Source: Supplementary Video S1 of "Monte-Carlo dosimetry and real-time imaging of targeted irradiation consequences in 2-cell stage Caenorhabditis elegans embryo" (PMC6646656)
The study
The authors use a focused proton microbeam (3 MeV, 1.5 µm spot) to irradiate the nucleus of one chosen cell, AB, in living 2-cell stage C. elegans embryos. They then film embryos of several GFP-tagged strains and model the energy deposited in the target.

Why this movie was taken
It is the non-irradiated control for the DNA damage marker strain WS1433 (opIs34[hus-1::GFP]). HUS-1 is a conserved nuclear protein of the 9:1:1 DNA damage checkpoint complex; its GFP fusion is used to visualise DNA damage. Single panel, GFP fluorescence in greyscale, widefield inverted microscope, 63x objective. The embryo lies in M9 medium between two thin polypropylene foils at about 20 °C. At the start there are two cells: the larger is AB (anterior), the smaller is P1 (posterior). One image every 10 s; the printed clock (min:s) runs from 00:00 to 59:50. Scale bar 10 µm.

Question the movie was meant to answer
Without irradiation, where is HUS-1::GFP in the cells of the early embryo, and does its distribution change over time as the embryo develops?

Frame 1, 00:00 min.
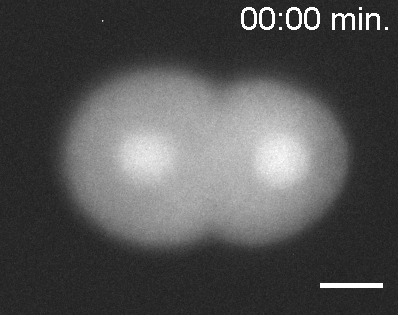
The two cells of this embryo, AB (anterior, larger) and P1 (posterior, smaller), are both in late interphase or prophase, with HUS-1::GFP concentrated in one nucleus per cell. The asymmetric first cleavage produced them. In other work, AB divides about two minutes before P1, and these early cycles alternate rapidly between DNA replication and mitosis on maternal supplies, with almost no gap phases.

HUS-1 belongs to the 9-1-1 clamp, which is loaded onto DNA at damage sites and helps activate the ATR checkpoint kinase. In undamaged nuclei it is expected to be diffuse, whereas in the C. elegans germline damage gathers it into bright foci. This unirradiated embryo therefore tests where the protein goes through normal division, when the nuclear envelope breaks down and re-forms.

Here each nucleus, roughly 8–9 µm wide, glows diffusely without distinct foci, so there is no visible sign of concentrated damage, although widefield blur could hide small ones. The cytoplasm also carries substantial signal, probably a maternal pool of HUS-1::GFP plus some autofluorescence and out-of-focus light. AB's nucleus is slightly dimmer and has a softer edge than P1's; it may lie slightly out of focus or be closer to mitosis, which a single frame cannot settle. Neither cell has begun to divide.

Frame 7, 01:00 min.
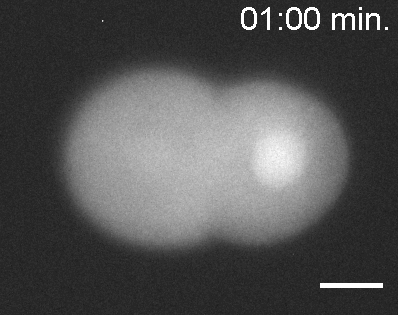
AB has entered mitosis: its nuclear barrier has failed and HUS-1::GFP has escaped into the cytoplasm, while P1 still holds its pool in an intact nucleus. AB's nuclear excess fades steadily over the full minute without the nucleus shrinking, and by 01:00 only about a fifth remains as a faint trace. Focus drift or bleaching is unlikely, because P1's nucleus stays bright and sharp. AB's softer edge at the start therefore probably reflected a nucleus already beginning to leak.

In the C. elegans zygote, nuclear pores come apart and make the nucleus permeable while the lamina still persists [PMC10355831]. A free protein would cross the cell within seconds, so the slower loss probably follows a gradually leakier envelope. AB's nucleus is only a few percent of the cell's volume, so the released protein should barely brighten the cytoplasm. No chromosome-shaped signal remains, suggesting that most HUS-1 is not stably bound to the condensing chromatin. P1's lag fits the normal AB-first order of division.

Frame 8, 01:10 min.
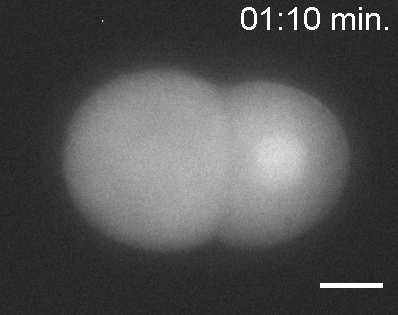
P1 still keeps HUS-1::GFP concentrated in its nucleus, and AB remains without a distinct nuclear pool, so the two cells are still out of step in the cell cycle. P1's nucleus looks dimmer and softer than 10 s ago, but the outlines of both cells and the cleft between them sharpened in the same step, so a shift in focal plane probably explains much of the drop. Early leakage through P1's nuclear envelope could contribute; if so, the nuclear signal should keep falling once focus is steady.

The AB loss is a different case, because it developed gradually while P1 stayed bright. AB's cytoplasm is now nearly even, with no visible concentration on chromosomes, which supports HUS-1 being mostly soluble in mitosis. AB is probably in prometaphase or metaphase, but the spindle and chromosomes are unlabelled, and no cleavage furrow is visible within AB.

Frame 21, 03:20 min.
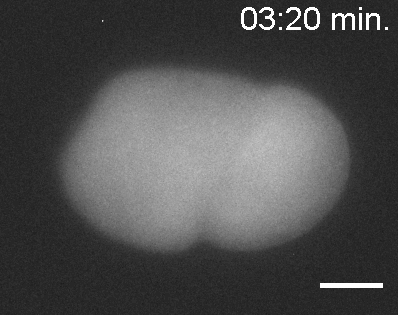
P1 has now followed AB into mitosis, and AB is changing shape as its own division proceeds. P1's nucleus held its reduced level steadily from 01:10 to about 02:00 instead of continuing to fall, so its dip at 01:10 was a lasting change of focus rather than leakage. Its HUS-1::GFP then faded between about 02:10 and 03:00, leaving only a broad haze with no chromosome-shaped signal. P1 thus repeats AB's release of a mostly soluble protein about two minutes later, matching the known lag.

From about 03:00, AB lengthens obliquely. One side slides posteriorly over P1 while the opposite side stays anterior, tilting the AB–P1 boundary. AB is probably in anaphase, its unlabelled spindle elongating and skewing within the confining eggshell. In other work, this skew places ABa anteriorly and ABp dorsally, so the side advancing over P1 is probably the future ABp. AB has no clear furrow or re-formed nuclei yet, so the daughters remain a prediction.

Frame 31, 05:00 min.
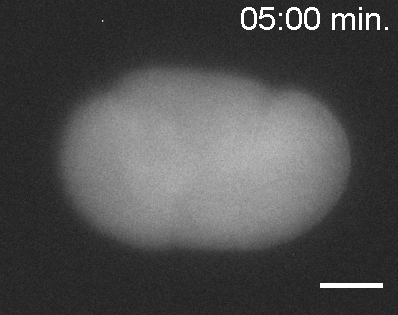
AB is now dividing in two, with its furrow cutting in between the future ABa at the anterior end and the future ABp, which lies over P1. A notch appears on AB's free anterior-dorsal side by 03:40, is sharpest at about 03:50–04:10, then becomes shallower and softer as the anterior cell rounds out. This supports the earlier anaphase reading and the predicted daughters. The furrow is presumably driven by an actomyosin ring, and the later softening probably reflects the daughters pressing together inside the eggshell. The movie does not resolve whether the ring has closed.

P1 extends anteriorly along its ventral side: its ventral cleft with AB moves forward and flattens, while ABp keeps a distinct cleft with P1 dorsally. P1 may be starting its own anaphase elongation, or may simply be filling space left by AB's skew.

HUS-1::GFP remains diffuse. The faint, broad brighter areas probably reflect cell overlap or thickness, and no clearly bounded daughter nucleus has yet re-accumulated the protein.

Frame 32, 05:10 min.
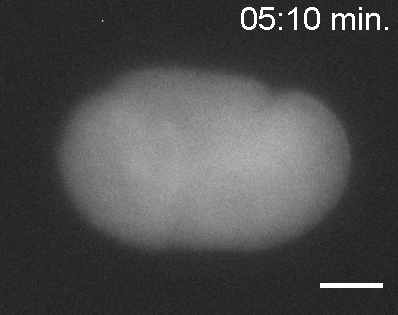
P1 and ABp show no certain change in these 10 s: P1 is still probably in or entering anaphase, and ABp has just been cut off from ABa. The dorsal cleft between ABp and P1 looks deeper and sharper while the ventral cleft grows fainter, but the whole embryo also dims by about 6% in this single step after holding steady for half a minute. A shift of focal plane or a slight tilt, bringing a different part of the boundary into view, explains all of this better than a sudden contraction, although rounding of P1 or ABp could add a little.

AB's notch came a little under three minutes after its nuclear signal was lost, and P1 lost its signal by about 03:00, so P1's own furrow would be due shortly before 06:00. Because the dorsal cleft was already present as the AB–P1 boundary, it should not be read as P1's furrow.

HUS-1::GFP stays mostly diffuse. The future ABa has a faint central brightening, which could be the first re-import, but it lacks a nuclear outline and is still too weak to be sure.

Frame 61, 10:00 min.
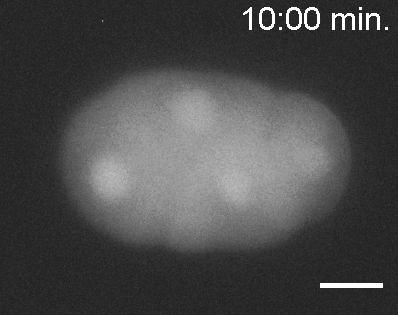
The embryo has reached the four-cell stage, and its daughter nuclei are re-forming and reclaiming HUS-1::GFP, so mitotic dispersal is reversible without irradiation. ABa's nucleus emerges by 06:00 and ABp's is clear by 06:50; both brighten gradually, as expected for import through rebuilt envelopes and pores. In hindsight, ABa's faint brightening at 05:10 was probably the start of this.

P1 has also divided: a posterior-ventral notch appears by 06:50, a little later than I predicted, and the nuclei of EMS (ventral) and P2 (posterior) emerge around 07:40–08:20, preserving the roughly two-minute lag. P2's weaker signal may reflect later import or poorer focus.

ABa's nucleus moves anteriorly and ABp's dorsally, roughly doubling their separation. Microtubules and dynein probably reposition them, helped by cell-shape change. All four nuclei are diffuse without obvious foci. They are probably already replicating DNA, so HUS-1 reloading fits ordinary cycling rather than a damage response.

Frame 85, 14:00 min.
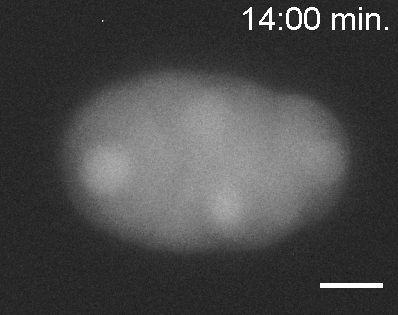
The four cells are in the interphase between divisions, keeping HUS-1::GFP in their nuclei as these grow. ABa's nucleus widens from roughly 6 to 7.5 µm while remaining bright, probably through continued import of protein and membrane addition as DNA replicates. P2's nucleus becomes distinct by 10:40–12:00, so its weak signal at 10:00 partly reflected late import or focus; it then blurs again.

ABp's nucleus grows broader and fainter. AB sisters normally cycle almost together and ABa's nucleus remains well defined, so a deeper position out of focus is likelier than envelope breakdown, though early leakage cannot be excluded. Whole-embryo dimming suggests some bleaching.

EMS's nucleus travels about 3 µm ventrally, probably carried by microtubule and dynein forces with help from cell-shape change. P2 bulges most clearly at 11:20–12:00, its cleft with ABp deepening and then softening, perhaps through a transient rise in cortical tension or a slight roll. No new furrow or distinct foci appear.

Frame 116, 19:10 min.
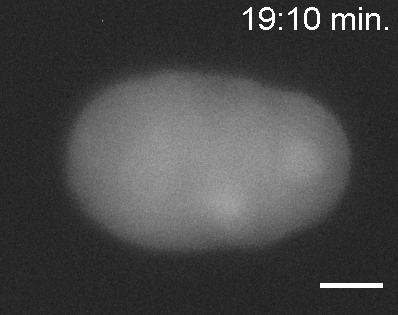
ABa and ABp have entered mitosis almost together, releasing HUS-1::GFP from their nuclei, while EMS and P2 still retain it. Both AB-daughter nuclei remain visible but softer at 16:40 and are gone by 17:30, whereas the EMS and P2 nuclei persist, so bleaching or a general loss of focus cannot explain it. ABp's nucleus had become clearer by 15:40, confirming that its blur at 14:00 was mainly focus.

AB's own release finished near 01:00, making this cycle about 16 minutes, close to normal at this temperature and with no sign of checkpoint delay. ABa and ABp usually divide roughly left–right, so their furrows may lie edge-on to our view; none is visible. The broad anterior haze at 19:10 is too ill-defined to call re-formed nuclei.

P2's nucleus moves about 3 µm anteriorly, away from the posterior cortex, probably pulled by centrosomal microtubules and dynein before division. EMS's nucleus is softer at 19:10, perhaps from early leakage or focus. No foci appear.

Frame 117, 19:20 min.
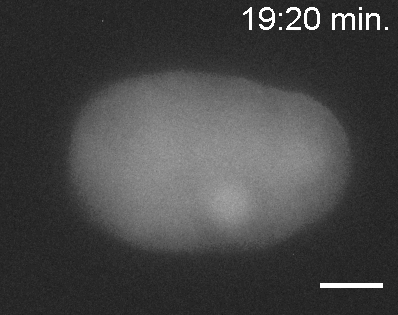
EMS still holds HUS-1::GFP inside an intact nucleus, while ABa and ABp remain in mitosis with theirs dispersed. The EMS nucleus regains a rounder, clearer outline within 10 s, so its softness at 19:10 was mainly focus, not early envelope leakage.

P2's nucleus becomes fainter and broader over the same step. EMS normally divides before P2, and the embryo's outline also shifts slightly, with the dorsal ABp–P2 cleft sharpening, so a small change in focal plane or a roll of the embryo is likelier than P2 entering mitosis first. ABa and ABp may contribute: if they are elongating along the viewing axis in anaphase, they could push their neighbours up or down inside the eggshell, but this view cannot show that.

No re-formed nuclei or furrow can be seen in either AB daughter, and no foci appear in EMS. If EMS keeps its usual lag of a couple of minutes, it should release its HUS-1 soon.

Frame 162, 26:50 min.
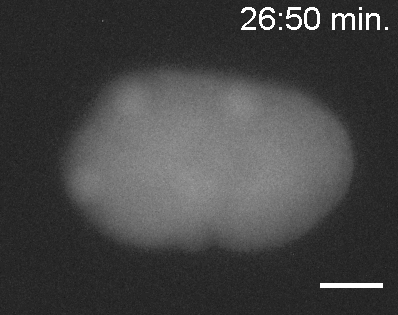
ABa and ABp have completed mitosis and EMS is now dividing, while P2 has probably entered mitosis. A notch cuts ABa's anterior surface at 20:40, so I was wrong to expect its furrow to lie edge-on. By 23:00 two anterior nuclei, probably those of ABal and ABar, and one dorsal ABp-daughter nucleus are reclaiming HUS-1::GFP; the other ABp daughter is presumably out of focus. The anterior pair separates from about 8 to 15 µm, probably through microtubule forces and cell rearrangement.

EMS's nucleus softens by 21:50 and is gone by 23:00, some five minutes after its AB neighbours, longer than I predicted. Its ventral furrow appears by 25:40 and deepens, separating the future MS (anterior) from E (posterior). Faint central brightening may be early nuclear re-import. P2's weak nuclear signal fades last, by 26:50, consistent with its slower cycle, though focus or bleaching could contribute.

No distinct foci appear, so HUS-1 still follows the cell cycle.

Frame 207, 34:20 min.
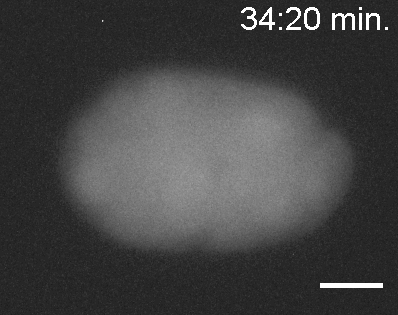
The embryo has probably reached the eight-cell stage: P2 appears to have divided, while the AB granddaughters that can be followed are still in interphase. A shoulder on the posterior surface at 29:20 becomes a sharp notch by 30:40–32:10, three to four minutes after P2's nuclear signal faded. AB, ABa and EMS took about three minutes from release to furrow, so this is probably P2's furrow, separating C (dorsal) from P3 (posterior); an unirradiated embryo of another strain in this study divides its P2 in the same place. A shifting ABp-daughter boundary could contribute. Neither posterior daughter has a clear nucleus yet.

MS and E reclaim HUS-1::GFP on either side of their ventral furrow by 28:00–29:20, and the furrow softens as they press together. E's nucleus then moves about 4 µm posteriorly, perhaps drawn by microtubule forces or carried by cell rearrangement. The visible ABp-daughter nucleus drifts posteriorly too, by about 5 µm.

The anterior-dorsal AB-granddaughter nucleus broadens and fades gradually from about 27:00, and is hard to make out by 33:00. The anterior-ventral and ABp-daughter nuclei still hold their HUS-1. AB-lineage cells divide nearly together, and outlines across the embryo soften while its signal barely falls, so loss of focus is likelier than envelope breakdown. No distinct foci appear.

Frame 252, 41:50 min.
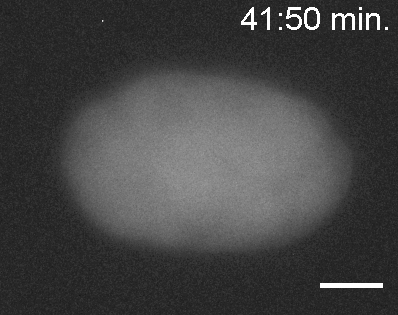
The AB granddaughters have entered mitosis, and the two whose nuclei could still be followed have released their HUS-1::GFP together. The anterior-ventral nucleus, probably ABar's, and the broad posterior-dorsal nucleus, continuous with the ABp daughter seen earlier, are both still visible at 37:00. Each loses its signal between about 37:20 and 38:40, half of it by about 37:50. E's nucleus stays visible through those minutes and the outlines do not blur, so neither bleaching nor general defocus explains the drop. A shared release by an ABa and an ABp descendant fits the near-synchrony of the AB lineage.

This release comes about 21 minutes after ABa and ABp's, longer than the 16-minute cycle before it. In other work, cell cycles in this embryo lengthen as cells become smaller [PMC4309120], so a longer round need not mean a checkpoint delay.

An indentation deepens on the anterior-dorsal surface from about 39:00. It continues the shallow dip left by ABa's furrow, which has drifted dorsally, so it is probably the existing ABal–ABar boundary deepening as the cells round up, not a new furrow. The C–P3 notch is almost flush by 41:50, probably as neighbours press together. No distinct foci appear.

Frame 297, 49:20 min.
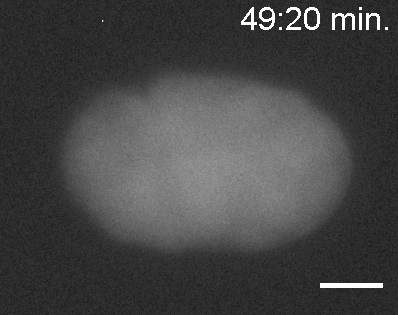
The AB descendants are probably back in interphase, and a few nuclei seem to be recovering HUS-1::GFP, though far less clearly than in earlier rounds. Through 45:40 the protein looks almost evenly spread. Faint, broad patches then appear in the anterior half by 46:30–48:10, one dorsal and one ventral; the ventral one persists at 49:20 beside a wider central haze. Re-import into AB-lineage nuclei is plausible some nine or ten minutes after the release near 38:00, but overlapping small cells and focus make their number and identities uncertain.

The older dip at the ABal–ABar boundary flattens after about 45:00. A new notch then opens from about 47:00 and is deepest near 49:20, some 5–6 µm farther dorsal and posterior, so it is a different boundary. Earlier furrows followed nuclear release by about three minutes, and this notch comes about eleven minutes after the last AB release. It is therefore more likely a boundary between existing AB cells, opened by rounding or rearrangement, than a furrow of that round, although a slightly crisper outline suggests focus also contributes.

The ventral cleft near the MS–E boundary deepens again from about 43:00, but I cannot tell whether either has divided. No distinct foci appear.

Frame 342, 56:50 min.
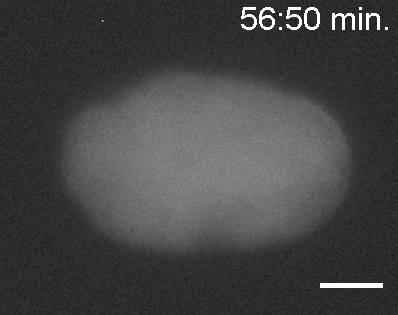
The embryo's HUS-1::GFP is now too evenly spread to read the cell cycle of its AB descendants, and no clear release marks another mitosis. The faint anterior patches and the central haze weaken gradually between about 50:00 and 56:00, whereas earlier releases that could be timed took one to two minutes. Slow fading fits small nuclei moving out of focus and overlapping better than a shared envelope breakdown. The last clear AB release was near 38:00; with cycles now about 21 minutes or longer, the next would not be due before about 59:00. Bleaching is a minor cause here, because the whole embryo dims by less than a tenth over this interval.

The anterior-dorsal notch of 49:20 becomes shallow by about 52:00, while the older dip nearer the anterior end reopens as a broad concavity, probably as neighbouring cells rearrange. The ventral cleft near the MS–E boundary deepens from about 55:00, perhaps as cells round up or shift. Gastrulation later begins ventrally, when the E daughters move inward at the 26-cell stage [PMC4152275], but nothing here shows ingression. No distinct foci appear, though such low contrast could hide weak ones.

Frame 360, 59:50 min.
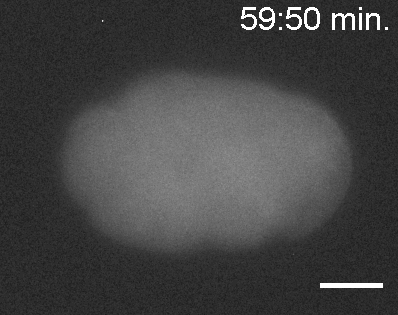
The embryo's ventral cells are changing shape or rearranging, while HUS-1::GFP remains too evenly spread to show which nuclei are in interphase. The cleft near the MS–E boundary becomes slightly shallower and shifts a little anteriorly. A second ventral indentation becomes clear farther posteriorly by 58:50–59:20, so the surface between them now stands out as a rounded bulge, then softens slightly by 59:50.

This bulge is probably an E-lineage cell or a close neighbour, rounding up or being pushed outward as nearby cells divide. A slight roll of the embryo could also contribute. In other work, gastrulation begins at the 26-cell stage, when the two E daughters are the first cells to move inward [PMC4152275]. With the last clear AB round near 38:00, this embryo probably still needs another round to reach that stage, and nothing here shows E cells sinking inward.

Across the movie, HUS-1 left nuclei in mitosis and returned afterward without distinct foci. That cycle was clear early on; smaller nuclei, overlapping cells and focus, with some bleaching, probably obscure it now, so the late uniformity shouldn't be read as permanent loss of nuclear HUS-1.

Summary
Early embryonic cells keep HUS-1::GFP in the nucleus during interphase, release it in mitosis, probably as the envelope becomes leaky, and re-import it into daughter nuclei. AB lost most of its nuclear pool by 01:00 and P1 between about 02:10 and 03:00. AB's furrow appeared by 03:40 and P1's by 06:50. ABa, ABp, EMS and P2 regained nuclear signal at about 06:00–08:20, and the ABa and ABp nuclei drew apart.

ABa and ABp released HUS-1 together by 17:30, EMS by 23:00 and P2 probably by 26:50, so the lineages drifted further out of step. Nuclei returned in AB daughters by 23:00 and in MS and E by 28:00–29:20. P2's probable furrow appeared from about 29:20 and was sharp by 30:40. Two AB granddaughters, probably ABar and an ABp daughter, released HUS-1 together near 37:50, about 21 minutes after their mothers. Later cells kept changing shape, but individual nuclei became hard to follow, probably through smaller nuclei, overlapping cells and focus, with some bleaching.

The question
The movie answers clearly for about the first 30 minutes, partly until about 38:00, and poorly afterwards. Without irradiation, HUS-1::GFP is concentrated diffusely in interphase nuclei, above a substantial cytoplasmic signal, and its distribution changes with the cell cycle. Both nuclei are bright at 00:00, no defined nucleus remains at 05:00, and four are back by about 08:20. At 19:10 EMS and P2 retain nuclear signal while ABa and ABp have lost theirs, an internal control against bleaching or general defocus. E plays the same role near 38:00. At 59:50 the signal is nearly even, so late localisation is unresolved. No distinct foci appeared. In the study's irradiated embryo of the same strain, bright foci are easily seen in AB, ABa and ABp, so foci that strong should have been visible here at those stages, although widefield blur could hide small ones.

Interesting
1. HUS-1 formed no chromosome-shaped signal in mitosis, and AB's pool took more than a minute to disperse. Most of it may be unbound and limited by gradual envelope leakage. I am fairly confident about the lack of strong binding, less so about the leakage. Confocal imaging with labelled histone, lamin and nucleoporins, plus FRAP, would test both.

2. The lag grew from about two minutes between AB and P1 to roughly five between the AB daughters and EMS, with P2 later still; two other unirradiated strains in this study show a similar AB-to-EMS lag. Lineage asynchrony is known, and other work links part of the AB–P1 lag to ATL-1/CHK-1 [PMC2660272]. Whether HUS-1 itself contributes is a guess; timing divisions in *hus-1* mutants with a histone marker would test it.

3. Nuclear contrast declined over successive rounds. Bleaching is only part of the cause: most of the embryo's dimming came in the first 25 minutes, while nuclei were still clear. Small nuclei, overlap and focus are likelier later, and a limited maternal pool shared among more nuclei is possible. My confidence in that last idea is low. Sparse-exposure confocal stacks, measuring total and per-nucleus HUS-1::GFP, would separate these explanations.

